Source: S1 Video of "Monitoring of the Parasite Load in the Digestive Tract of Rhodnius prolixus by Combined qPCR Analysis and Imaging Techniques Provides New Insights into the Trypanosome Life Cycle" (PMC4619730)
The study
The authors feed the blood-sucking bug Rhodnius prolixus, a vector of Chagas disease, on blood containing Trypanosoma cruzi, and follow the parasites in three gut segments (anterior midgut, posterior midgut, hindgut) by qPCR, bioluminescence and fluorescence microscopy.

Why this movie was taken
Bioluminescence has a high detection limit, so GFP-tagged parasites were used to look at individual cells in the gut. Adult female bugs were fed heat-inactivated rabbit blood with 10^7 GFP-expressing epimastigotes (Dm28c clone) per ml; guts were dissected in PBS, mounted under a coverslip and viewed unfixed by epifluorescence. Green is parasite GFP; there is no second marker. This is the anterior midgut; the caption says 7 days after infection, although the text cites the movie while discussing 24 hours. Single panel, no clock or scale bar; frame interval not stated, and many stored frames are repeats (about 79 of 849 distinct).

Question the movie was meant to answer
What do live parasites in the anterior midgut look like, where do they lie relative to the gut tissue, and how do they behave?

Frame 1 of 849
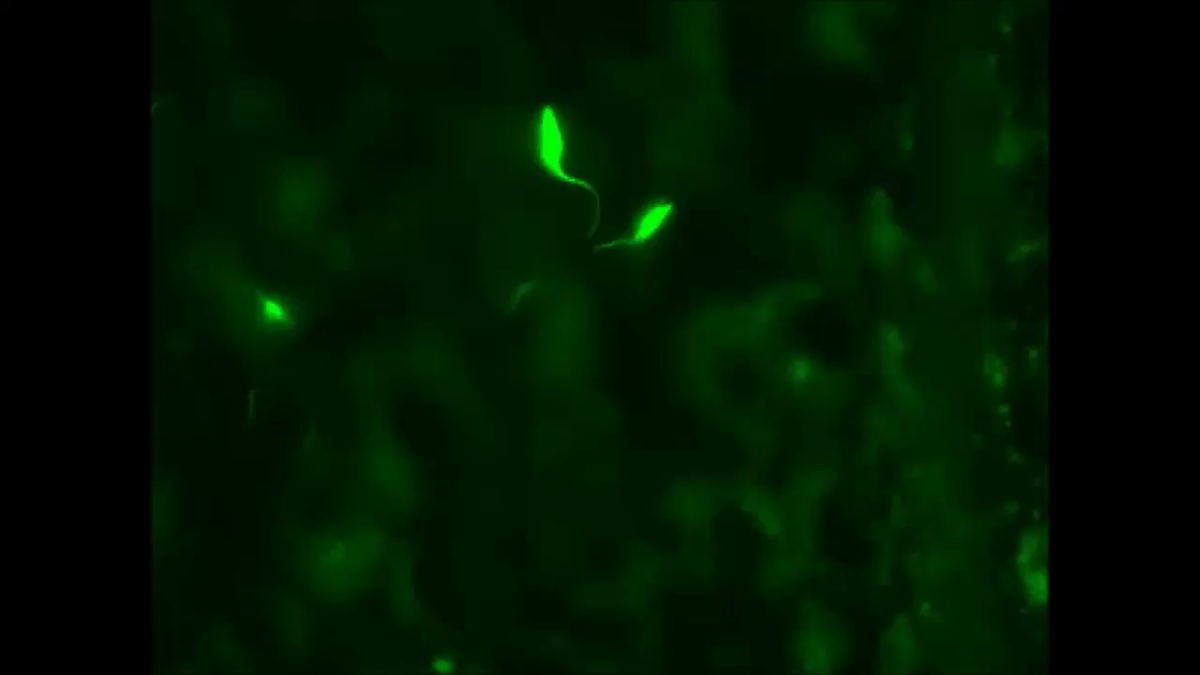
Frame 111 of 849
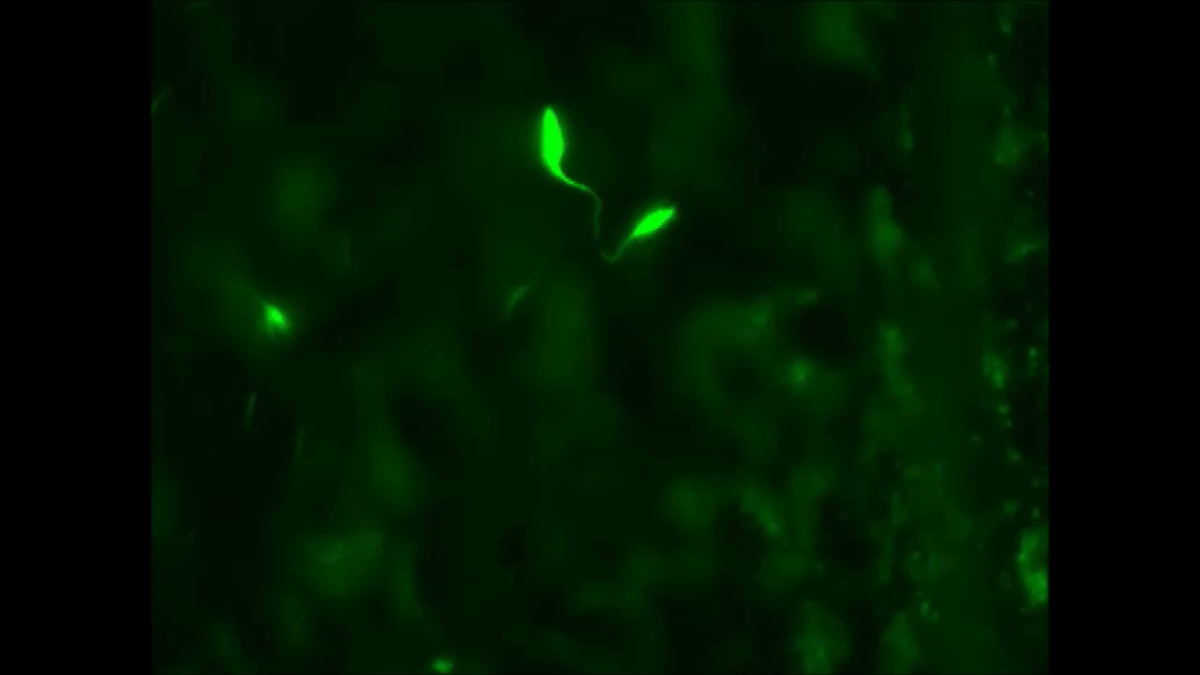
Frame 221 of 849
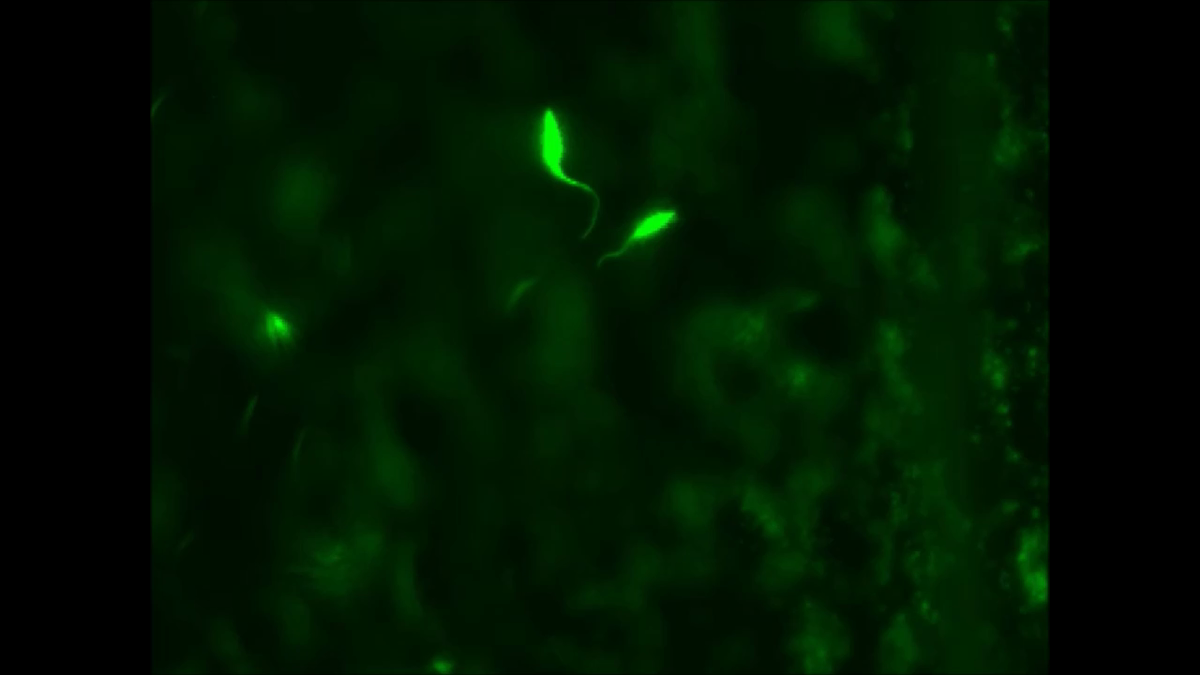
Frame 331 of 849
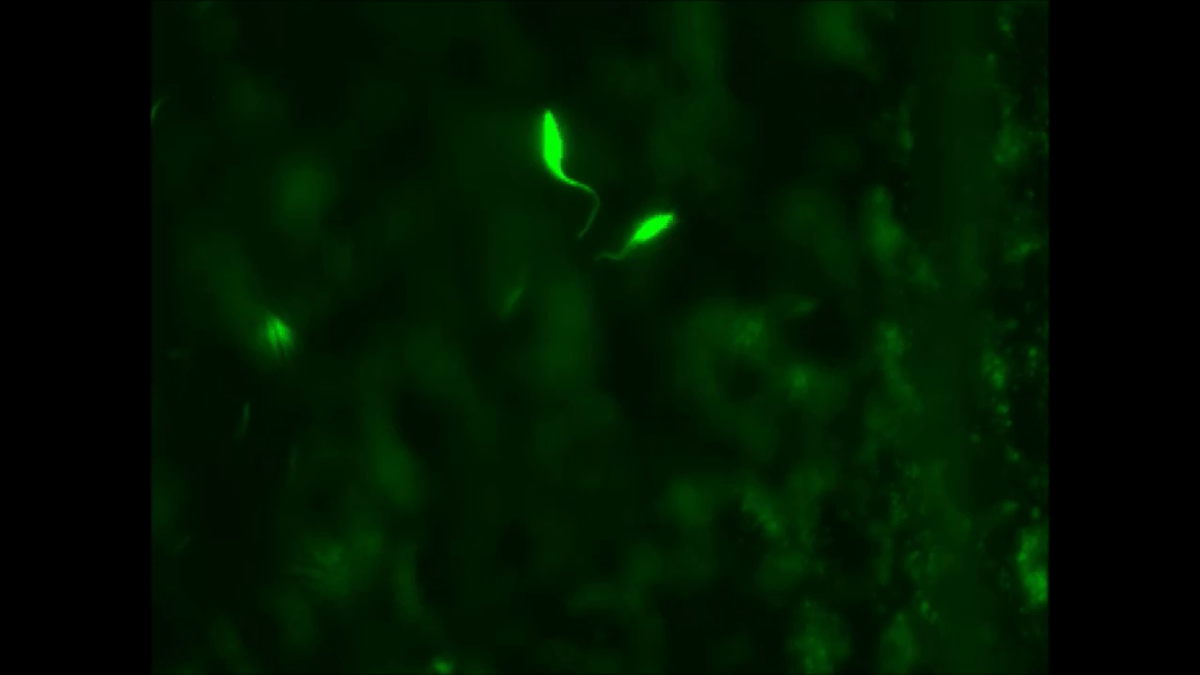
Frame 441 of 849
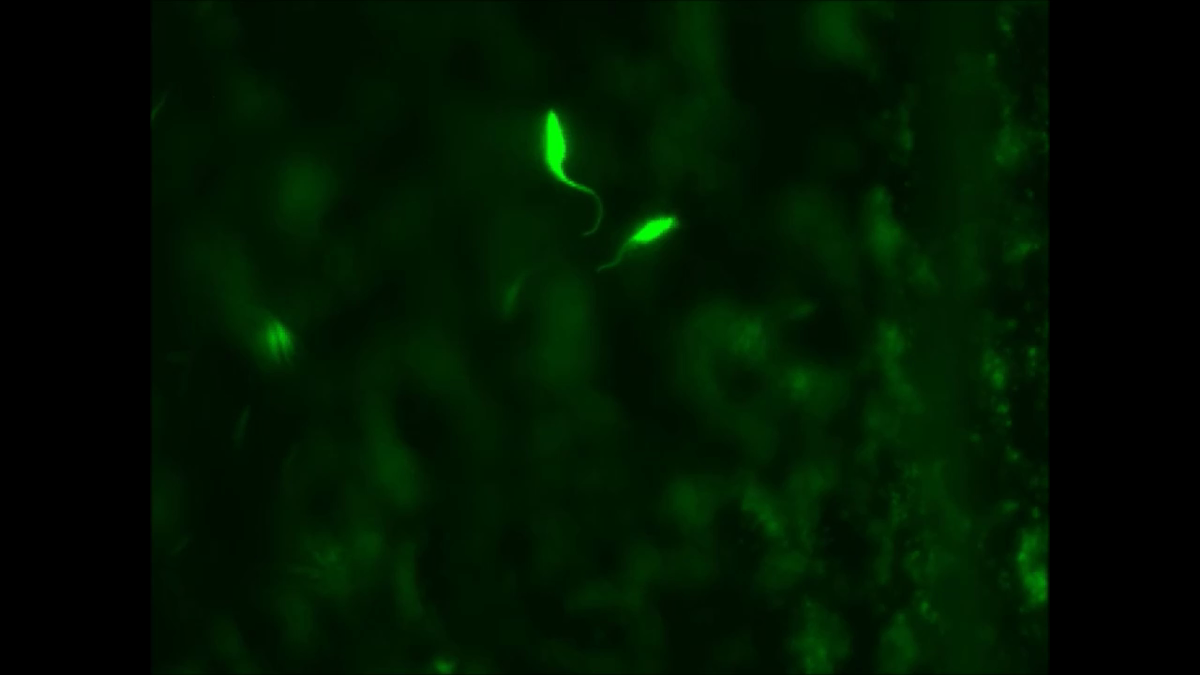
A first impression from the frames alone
Isolated base-to-tip bends that turn the cell without advancing it. Seen: a bend near the flagellar base moves outward, sharpens in the distal half and runs off the tip by about frame 145. A weaker bend repeats the passage in about 331-441. The body rotates with each passage but does not advance flagellum-first. Known: trypanosomatid forward swimming normally uses tip-to-base waves, and base-to-tip beats are linked to reorientation. Inference: this cell may be using a turning or stalled mode in the midgut preparation. Sparse distinct images could alias a fast beat, but the gradual change of shape across many images makes slow single bends plausible.

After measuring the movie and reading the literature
Slow outward flagellar bends in one gut parasite
In a freshly dissected insect gut, one of two sharply seen Chagas parasites sent two slow, separate bends outward along its flagellum while its body turned a few degrees without swimming forward; a similar reverse beat is already known in this species, and this cell may simply have been failing.

Trypanosoma cruzi epimastigotes usually swim with the flagellum in front, pulled by waves that run from tip to base. The first reader saw the opposite in one midgut cell: separate bends running from base to tip, turning the cell without moving it forward. No passive-cell, light or buffer control exists, and the frame interval is unknown, so cause cannot be tested here.

The observation holds for one of two sharp cells, in two events. A new image appears about every ten stored frames. One bend moves outward in nine of nine steps between frames 39 and 129, sharpens from 2.8 to 7.6 degrees per pixel, and has left the tip by about frame 149. The flagellum then keeps a near-fixed S-shape from 189 to 349. A weaker bend moves outward in seven of seven steps between 359 and 429 and fades distally. During and just after these bends the body turns about 23 and 8 degrees. Movement along the flagellum during each bend is under half a pixel.

Several measurements speak against a simple link. The body also turns back about 10 degrees, and later turns by about 6, without a travelling bend: two of four rotation episodes. The bend-rotation correlation is not distinctive. Across the film the cell drifts 18 pixels, mostly sideways but partly flagellum-first. The neighbour's bend also creeps outward slowly.

Aliasing of a fast beat is unlikely: steps go one way, a pause separates the bends, their speeds differ, and the flagellum is no wider when moving. Passive bending by flow is the stronger rival, though tissue is nearly still and the first bend sharpens as it travels.

So outward bends are seen; active generation and a turning function are inferred. Fading activity suits a stalled or failing cell under a coverslip at least as well as deliberate turning.

S2 contains a cell that moves flagellum-first by up to about 20 pixels per image. Neither S2 nor S3 shows a clear repeat, though cells there were not all traced.

The source paper does not describe this. Fig 7C is the same field, with a legend saying free-swimming. The phenomenon is known: T. cruzi epimastigotes can switch to a slower, asymmetric base-to-tip beat that reorients the cell (PMC6737910; also). The primary paper could not be opened. What remains new is the gut preparation and two isolated bends in one cell. High-speed, low-light imaging of many cells, in gut contents and in PBS, would decide.

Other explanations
1. Passive deformation by flow, slide drift or contact with the neighbour's flagellum, about 21%. For: sideways drift of this cell, about 34 px drift of the left out-of-focus cell, slow creep of the neighbour's bend, tips almost touching early. Against: tissue still; bend 1 sharpens and travels 23 px in 9 images while the neighbour's bend hardly moves in the same images.
2. Aliased fast tip-to-base beat, about 9%. For: sparse images, unknown interval. Against: 9/9 and 7/7 outward steps, a 16-step pause, two different speeds, gradual body turn, and flagellum width 6.5 px both moving and static. A short exposure with a nearly locked beat is not strictly excluded.
3. Out-of-plane rotation mimicking bend travel, about 5%. Against: traced length 63-72 px.
Cause of slowness is untested: excitation light, PBS and coverslip, cooling or low energy, versus a gut-specific state.

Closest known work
NEAREST OPENED: PMC6737910 (passages) states that T. cruzi epimastigotes normally beat tip-to-base and can switch to an asymmetrical, ciliary-type base-to-tip beat at lower frequency that causes cell reorientation, citing Ballesteros-Rodea 2012. Same: species, stage, direction, turning. Left as new: ex vivo anterior midgut, and two isolated bends with a long pause, in one cell.
PMC3263639 (Ballesteros-Rodea 2012, primary source): tried, not in the open collection; known only through citing papers, so isolated bends may already be in it.
PMC10470501 (opened): epimastigote beat has asymmetric base-to-tip waves, citing the same paper.
PMC8777028 (opened, passages): T. cruzi beat starts at the tip; tumbling seems important for direction changes.
PMC7595685 (opened, passages): Leishmania base-to-tip about 5 Hz versus 20-25 Hz tip-to-base; the former rotates the cell; paralysed mutants can hold a static bend.
PMC10128032 (opened, passages): T. cruzi amastigote, about 0.7 Hz quasiperiodic beat; other stage, short flagellum.
PMC5110981 (abstract only): cAMP induces wave reversal in Leishmania.

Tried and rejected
Repeated frames: one frame per real image used. Tissue drift: too small to explain the motion. Blur test for a fast beat: equal widths moving and static. First trace lost the dim flagellum late; repeated with a lower threshold. Tight bend-speed/rotation coupling: not robust. Real time scale: no clock; Fig 7 bars give only a rough 0.21-0.28 micrometre/px, so no beat frequency is claimed. Same bend in S2 (beaded cell) and S3 (attached cells): none clear. Earlier wording that the larger cell's bends stay fixed was withdrawn: its bend creeps outward over the film.

